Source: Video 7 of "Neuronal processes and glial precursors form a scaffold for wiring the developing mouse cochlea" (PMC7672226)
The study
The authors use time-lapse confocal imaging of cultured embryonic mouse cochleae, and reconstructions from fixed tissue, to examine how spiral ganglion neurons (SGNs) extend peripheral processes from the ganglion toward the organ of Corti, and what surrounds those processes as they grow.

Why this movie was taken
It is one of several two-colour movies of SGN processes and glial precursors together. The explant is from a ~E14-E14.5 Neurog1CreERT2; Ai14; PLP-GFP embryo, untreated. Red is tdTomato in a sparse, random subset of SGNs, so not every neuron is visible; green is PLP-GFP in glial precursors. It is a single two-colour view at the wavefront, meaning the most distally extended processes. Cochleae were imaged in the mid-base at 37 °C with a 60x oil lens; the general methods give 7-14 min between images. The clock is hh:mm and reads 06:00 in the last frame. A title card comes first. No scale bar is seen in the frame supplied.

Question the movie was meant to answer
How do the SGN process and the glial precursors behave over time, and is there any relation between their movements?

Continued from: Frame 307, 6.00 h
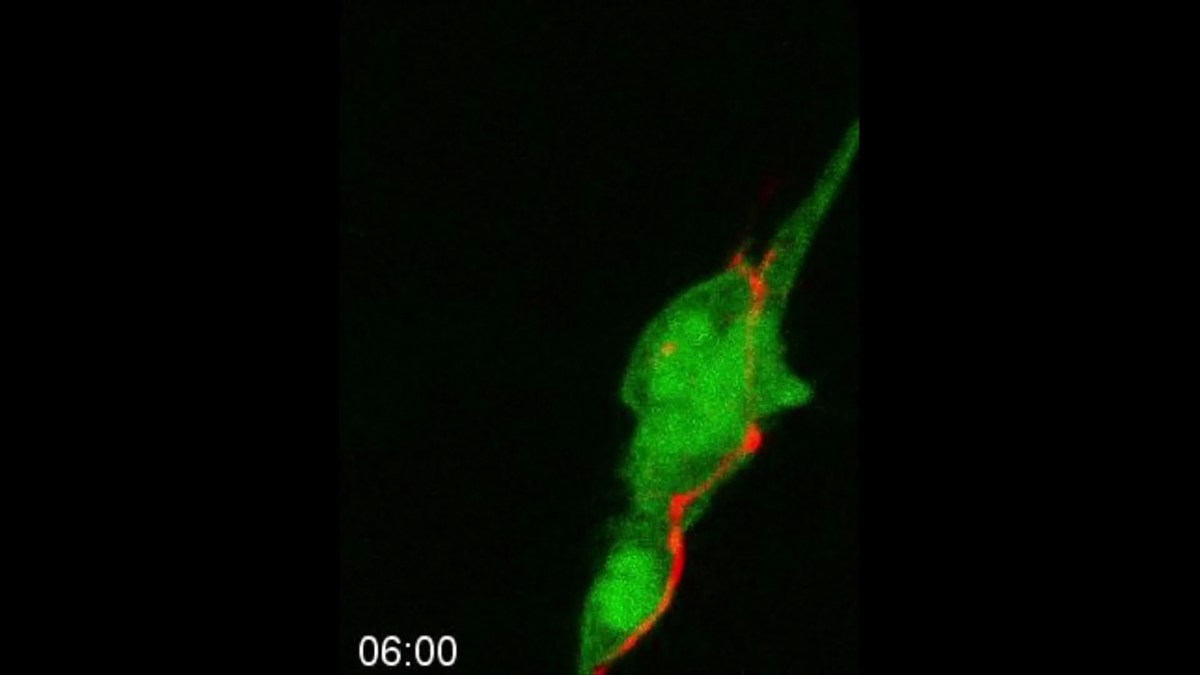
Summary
At the wavefront, an SGN process extends by filopodial trial, side branching and partial withdrawal, in constant company with glial precursors that cycle between protrusion and soma movement. At 00:00 the growth cone lay slightly ahead of its nearest glial process, which then withdrew about 14 µm by 00:45. The neurite tip stalled and its distal segment faded, while the neighbouring glial precursor advanced with no labelled neurite on its process. The shaft kept its route along the first glial soma; side twigs nearly encircled that soma at 01:45 but did not form a new route. At 02:25-02:30 a side branch reached the neighbour's pre-existing process, and by 03:40 a broad growth cone had surged along that cell. Between about 03:20 and 04:10 the glia changed rank: the first soma took the lead and the neighbour's slipped back. The neurite reached past the glia at 04:50 and mostly withdrew by 05:05. A glial process made its longest reach from 05:10 to 05:20, and at 06:00 the growth cone forked at its base.

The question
The movie answers partly. The SGN process and glial precursors stay closely associated and progress in the same overall direction, but their steps are not matched. Glia usually lie ahead after about 01:40, clearly at 03:00 and 06:00, and the neurite's new branches arrive on glia already present (02:25-03:40). This supports glia as a likely substrate. However, the neurite tip led at 00:00, probed beyond visible glia at 04:50, and advanced while the glial tip collapsed at 03:35-03:40, so strict leader and follower roles do not fit. Two other wavefront movies of the study look similar, with glia mostly at or beyond the growth cone and brief exceptions. Elsewhere, mice lacking these glia still send SGN fibres to the organ of Corti, but many overshoot it (PMC3981815), so glia may matter more for targeting than for growth itself. Guidance remains unproven here: one labelled neurite, no perturbation, possible unlabelled axons, and focal drift.

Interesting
First, the SGN process gave up its leading tip and resumed growth from a side branch on another glial cell (02:15-03:40). The old tip had lost its glial cover before it faded, so glial contact might decide which branch survives. I am confident of the switch, less of the cause; denser z-stacks with membrane and microtubule labels, plus ablation of the contacted glial cell, would test it.

Second, glial reach and soma movement are loosely coupled. The neighbour's nucleus advanced about 20 µm between 01:45 and 02:55 while its tip surged and withdrew, then slipped back about 8 µm between 03:20 and 04:10 as the first cell overtook it. Reaches may be exploratory, with adhesion deciding when the soma moves. I am fairly confident; nuclear and adhesion reporters, with acute myosin II inhibition, would test it.

Third, the swelling where the first branch failed persisted as a tdTomato bead until 05:45, moving little as the first glial soma passed it. A strand linked it to the shaft at 04:10, so it was probably an attached branch remnant. Whether the spot over the leading nucleus at 06:00 is the same bead, perhaps engulfed, is unknown; confidence there is low. High-resolution stacks with a lysosomal marker would distinguish these.

